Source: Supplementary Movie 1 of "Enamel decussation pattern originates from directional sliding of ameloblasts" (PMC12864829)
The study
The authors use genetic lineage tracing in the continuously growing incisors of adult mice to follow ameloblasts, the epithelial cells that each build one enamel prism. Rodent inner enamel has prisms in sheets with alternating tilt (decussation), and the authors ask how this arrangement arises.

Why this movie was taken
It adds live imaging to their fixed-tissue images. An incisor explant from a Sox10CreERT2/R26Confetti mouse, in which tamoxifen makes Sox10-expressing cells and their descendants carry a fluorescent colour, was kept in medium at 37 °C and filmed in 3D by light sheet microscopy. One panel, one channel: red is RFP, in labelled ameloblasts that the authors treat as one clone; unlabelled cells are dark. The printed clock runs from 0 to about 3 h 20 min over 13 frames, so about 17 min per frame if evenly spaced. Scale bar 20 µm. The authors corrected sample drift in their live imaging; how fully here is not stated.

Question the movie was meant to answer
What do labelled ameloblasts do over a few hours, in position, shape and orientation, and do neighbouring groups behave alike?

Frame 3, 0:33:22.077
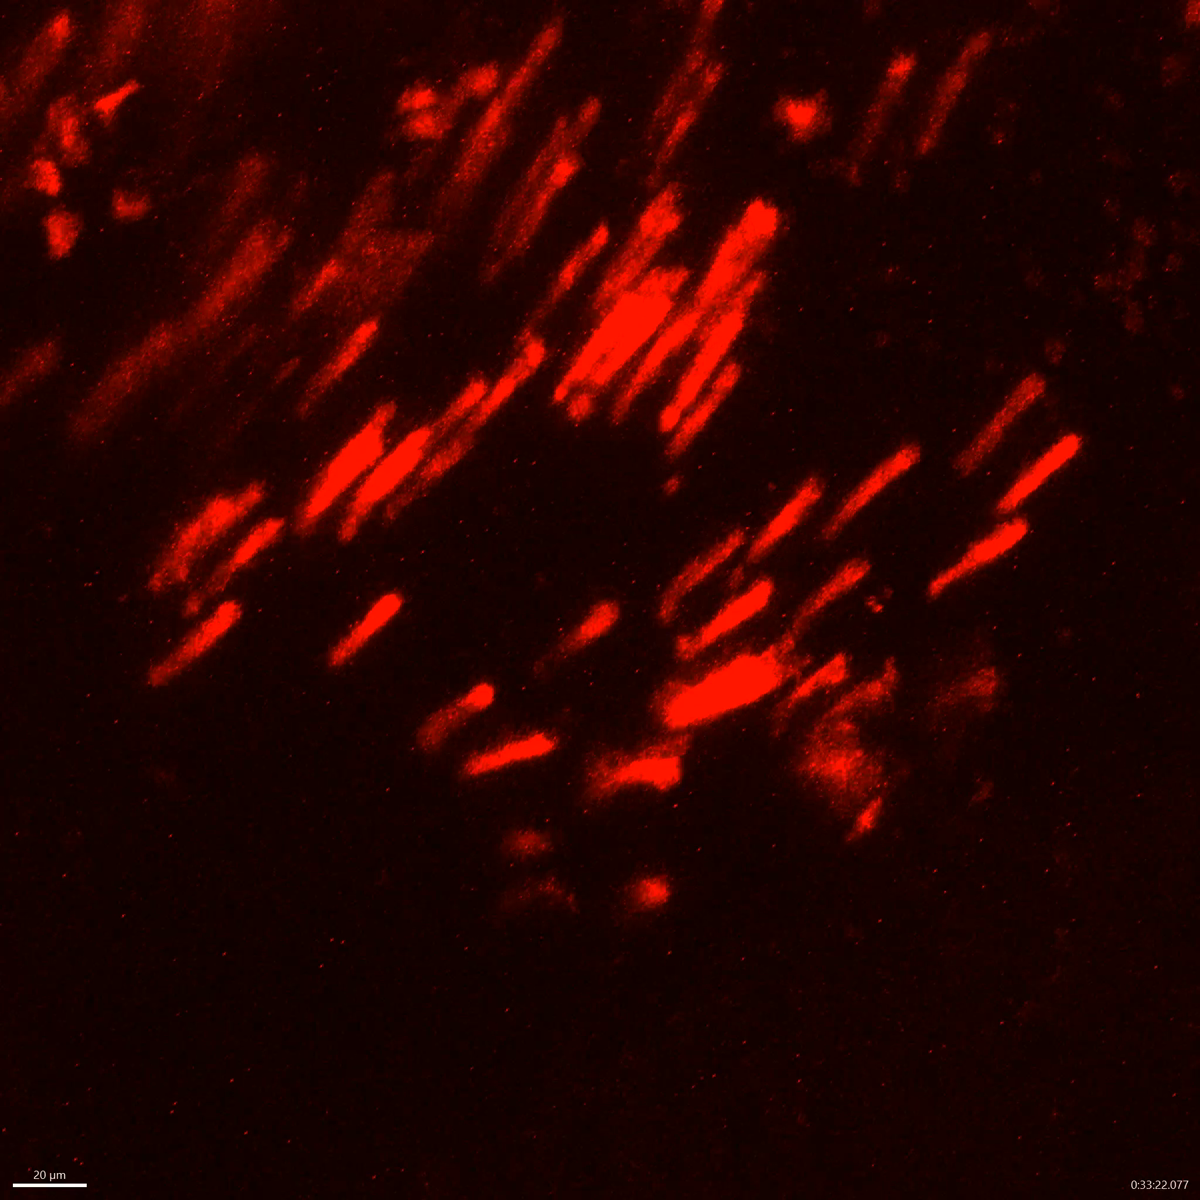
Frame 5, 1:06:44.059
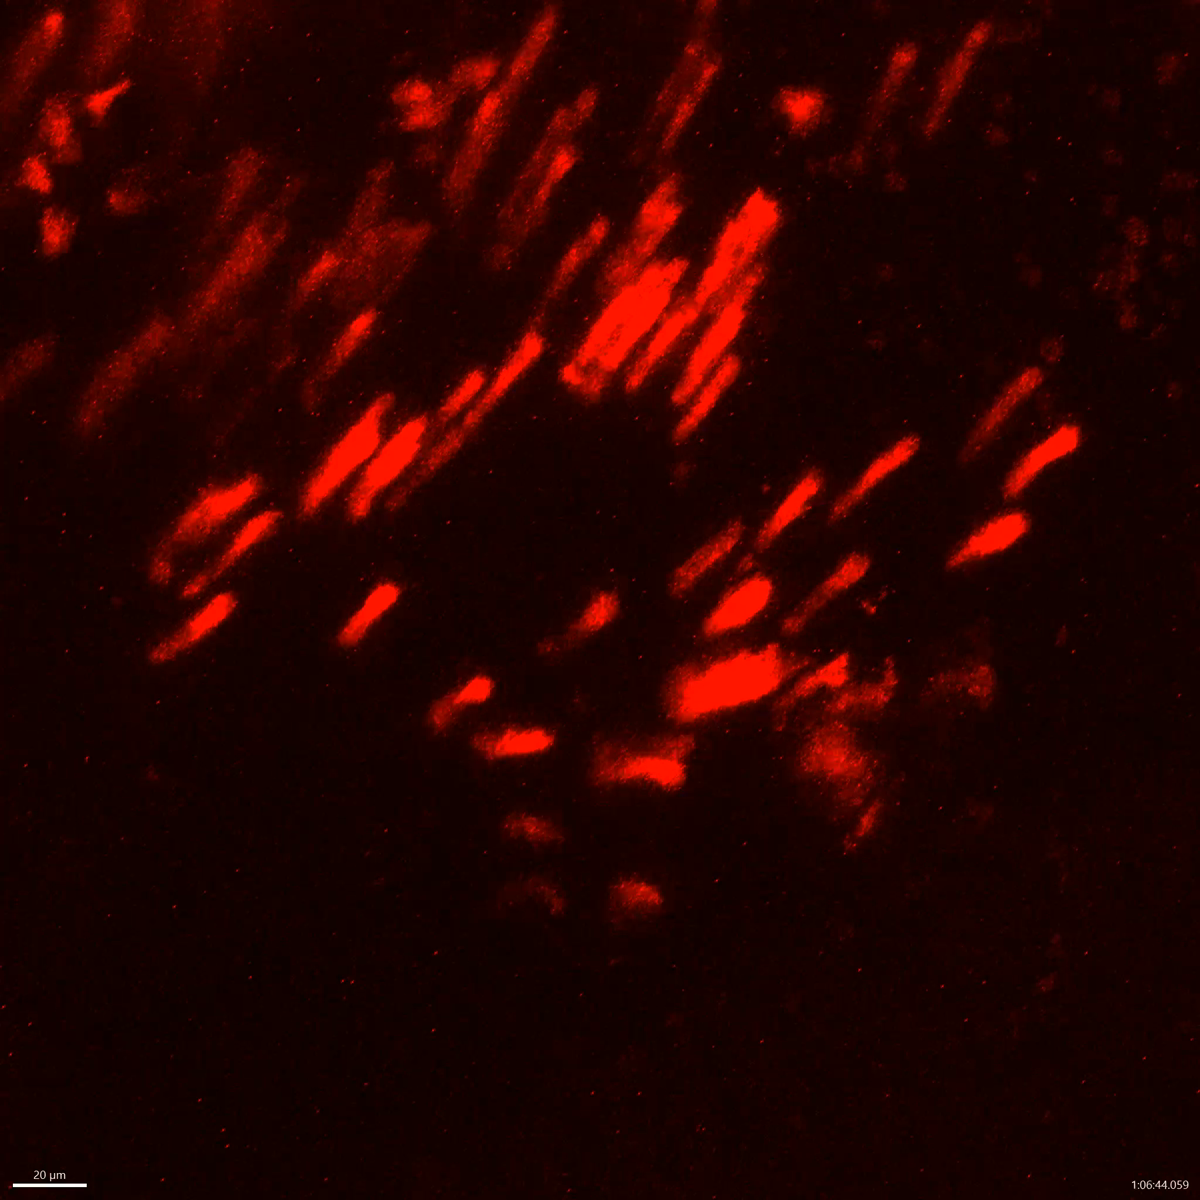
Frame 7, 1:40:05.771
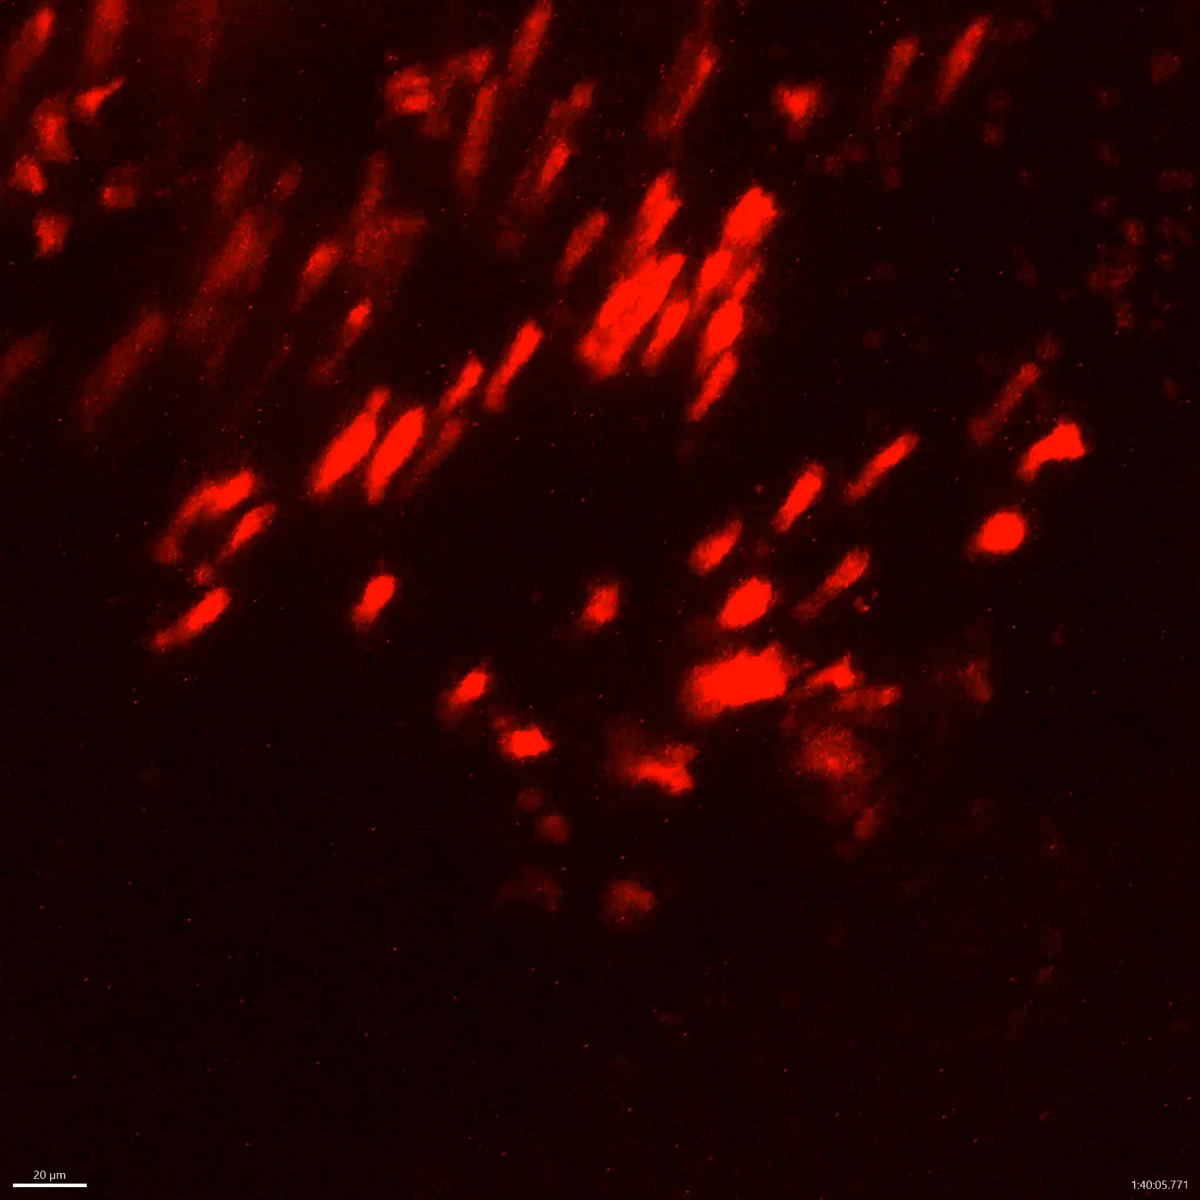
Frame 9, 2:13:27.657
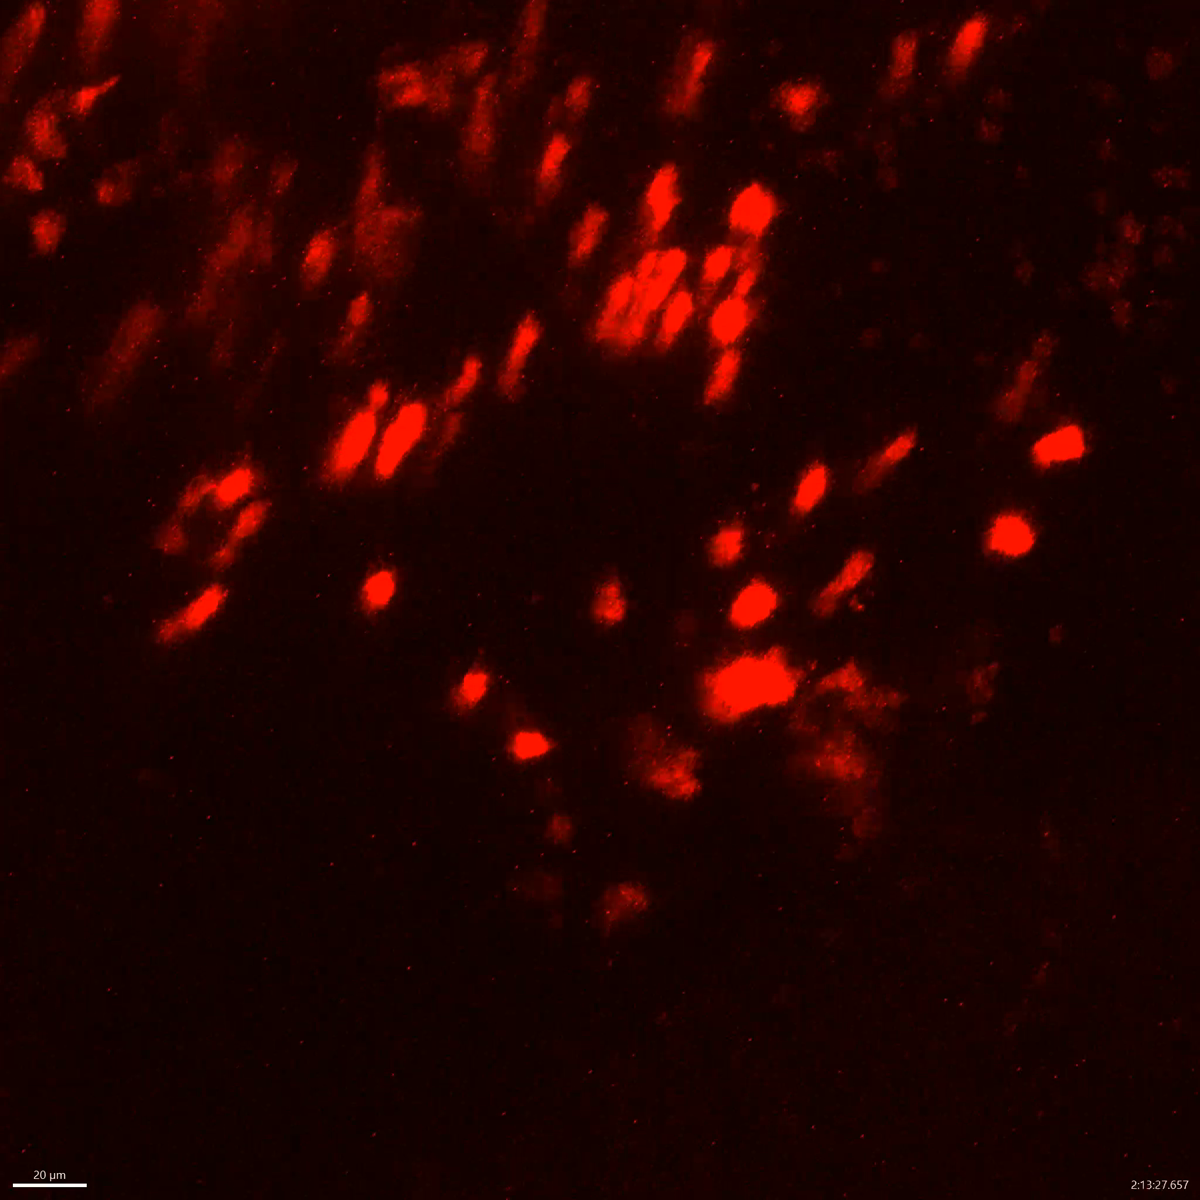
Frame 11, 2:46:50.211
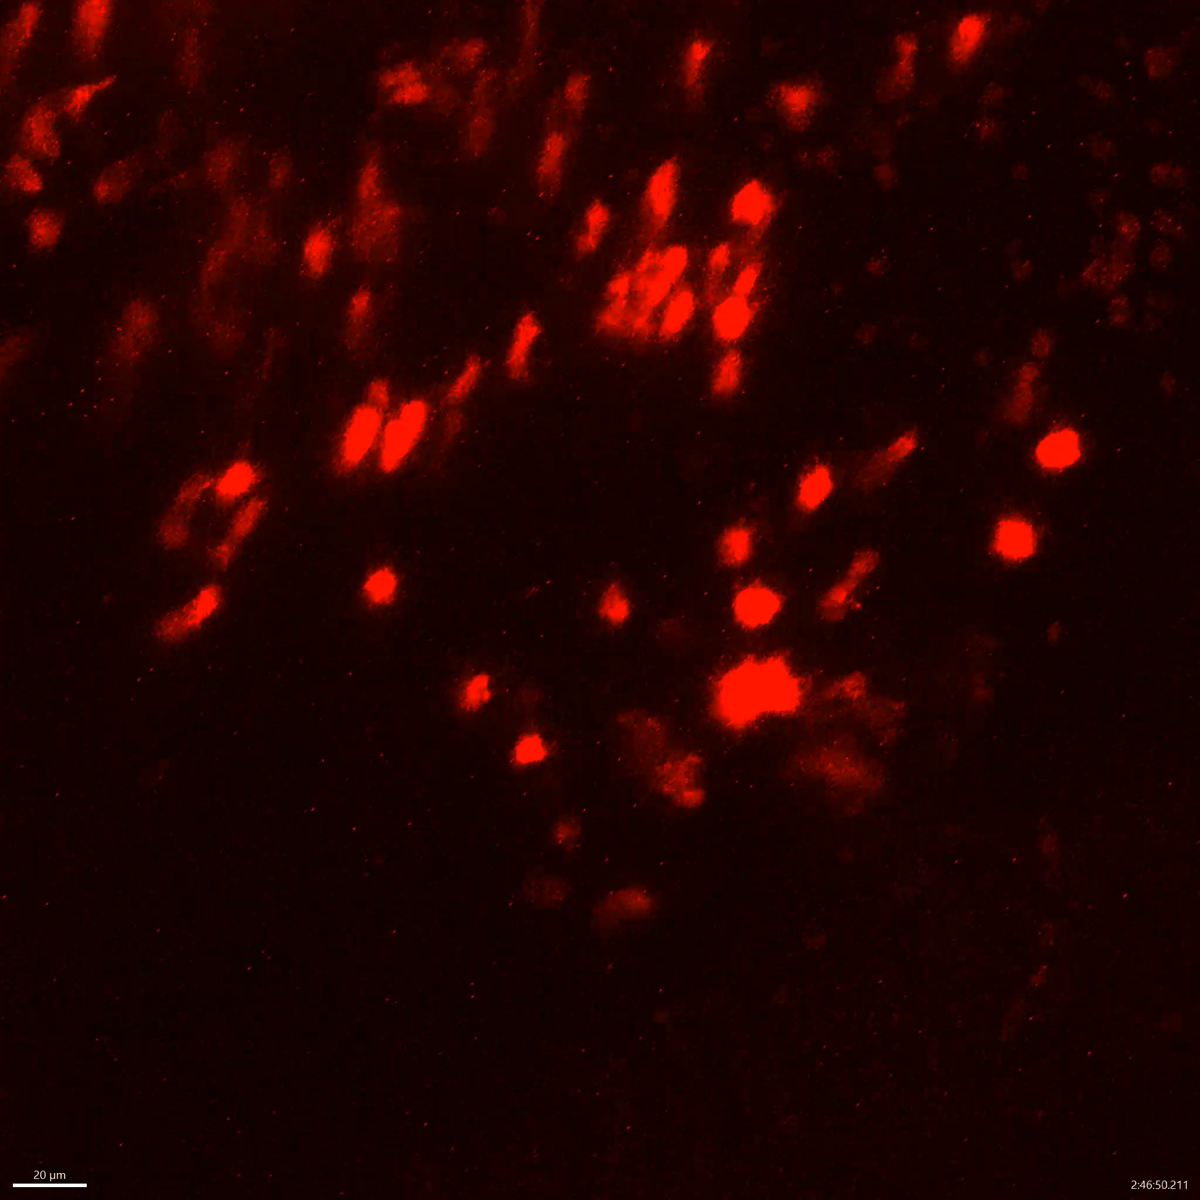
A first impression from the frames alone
One-sided shortening could imitate migration of the upper group away from the split. Seen: upper cells lose the ends that border the unlabelled zone, so the zone widens there even where their leading ends advance only a few micrometres. Inference: centroid tracks would record about half of each cell's shortening as forward movement. In lower cells the same retraction moves centroids toward the zone, opposite to the late backward displacement of that group. Shape change could therefore inflate apparent migration above the split and mask it below. A smaller separation remains when leading ends and an already round far-right cell are followed, so shortening does not explain all of it.

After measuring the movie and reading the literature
Cell shortening mimics migration, not the separation
In one film all 20 measured enamel-forming cells, on both sides of an unlabelled gap, shortened mainly from the same-facing end, so the middle of each cell seems to travel further than its front; but the two groups still part by about 7 micrometres whichever part of the cell is followed, and the cause of the shortening is untested.

The decisive tests cannot be run: the movie has no nuclei, depth or viability marker, and there is one explant. What can be asked is whether both ends of each cell move alike.

They do not. All 20 measured cells (9 upper, 11 lower) are shorter by frame 12, and in all 20 the down-left end moves further along the cell than the up-right end; in 18 of 20 more than twice as far. Mean length falls from 25.5 to 14.7 um above the gap and from 25.1 to 10.9 um below it, while front ends advance only 2-3 um. The effect holds at 35-60% of peak brightness; at 75% it nearly vanishes above the gap and persists below. The first reader's observation is confirmed, though it is not special to the upper group.

A centroid track therefore overstates along-axis travel: 8-9 um against 2-3 um at the front, in frames 3-12. The arrows in Fig 5 run largely along that axis, and panel b shows shorter cells without comment. In frames 1-6, near the interval in that figure, most motion is instead shared by both groups, including their front ends.

The proposed consequence for the split is mostly not borne out. Both groups retract in the same direction, so the bias nearly cancels: separation is 6.6 um by rear ends, 6.8 by centroids and 7.0 by front ends. With other choices of direction and cells, the centroid exceeds the front-end value by at most 1.0 um. Front ends advance in 7 of 7 upper and 5 of 10 lower cells without overlap; against this, hand-traced bordering cell U_146 moves 0.6 um the wrong way in frames 5-12. Shortening does widen the visible dark zone by about 2.5 um more, and only partly masks the late lower retreat: 8 of 10 centroids show it, against 9 of 10 fronts.

Why cells shorten is untested. Twelve of 15 cleanly segmented cells widen, which suggests rounding, but only 5 of 15, none above the gap, keep their estimated volume. Fading or tilt must contribute. Deterioration or detachment of the explant is plausible inference. Nor is it settled that the groups migrate: smooth tissue strain fits about as well.

The passages, figures and supplement read do not report the shortening. The nearest paper opened tracks live ameloblasts without comparing ends in the passages read. This is a useful caution about one movie, built from ordinary effects.

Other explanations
1. Whole-cell translation only (the finder's refuter): predicts equal end motion. Against: trail exceeds lead in 20 of 20 cells. About 2% as sole account; some translation remains.
2. Tilt toward the viewer: predicts shortening without widening. For: L_159, L_162 and U_iso180 do not widen beyond 2%, and U_98, U_68 by only 11-12%. Against: 6 of 15 widen over 30%. About 25% as main cause overall and higher for upper cells; not excluded without the stack.
3. Fading plus threshold shrinkage: frame mean falls 45->34, 8 of 15 cells lose over 25% of estimated volume, upper effect weak at 75% threshold. Against: threshold is relative to each cell's peak; lower cells still show 13.5 vs 1.3 um at 75%. About 15% as main cause, more for upper cells.
4. Rigid drift: cannot alter lengths or relative separation. It, or shared tissue movement, dominates frames 1-4 and 13. About 2% for shortening.
5. Separation as smooth tissue strain or rotation instead of two migrating groups: leave-one-out error affine vs step, frames 3-12, dx 2.37 vs 2.19, dy 2.14 vs 2.12; frames 5-12, dx 1.71 vs 1.65, dy 2.58 vs 2.75. Unresolved, about 50%.

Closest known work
Nearest: PMC10620228 (opened in passages), ex vivo incisor time-lapse tracking tdTomato ameloblasts and Hoechst-positive cells, moving to the incisal tip. Same: live ameloblast tracks over hours. Differs: no end-versus-centroid comparison, shortening or split reported in the passages read.
PMC10165398 (opened in passages): partial adhesion loss triggers actomyosin-dependent rounding of cultured cells. Same: a possible mechanism; differs: no ameloblasts, not tested here.
PMC13132921 (passages): fixed FIB-SEM of ameloblast junctions and orientation. PMC6326826 (passages): enamel rod arrangement, no live cells. PMC12864829: source.
Left as new: only the measurement, in this one movie, that shortening contaminates axial tracks but hardly the group separation. Shape-biased centroids and rounding are ordinary effects; the search on centroid bias gave titles and abstracts only.

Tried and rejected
- Rejected from my first draft: "roughly conserved volume" as general support for rounding. It holds in 5 of 15 cells and 0 of 4 upper cells.
- Narrowed: "centroids hide the lower retreat". From frame 7, 8 of 10 centroids show it against 9 of 10 leads.
- Narrowed: equality of separation measures holds near my chosen normal; other directions give differences of up to about 1 um.
- Fixed camera specks as drift reference: background correlates at zero shift, but specks do not persist; dropped as possible compression.
- Automatic segmentation merged the touching upper bundle; hand lines replaced it for five cells; U_155b at frame 3 hit the line edge. Separation without hand-line cells (4 upper, 10 lower) is 6.8/6.5/6.3 um.
- Per-frame agreement of measures rests on 4 upper cells. L_174 was inconsistently segmented and left out of group means; including it gives 7.0/7.2/7.4.
- p values treat cells as independent, which they are not.

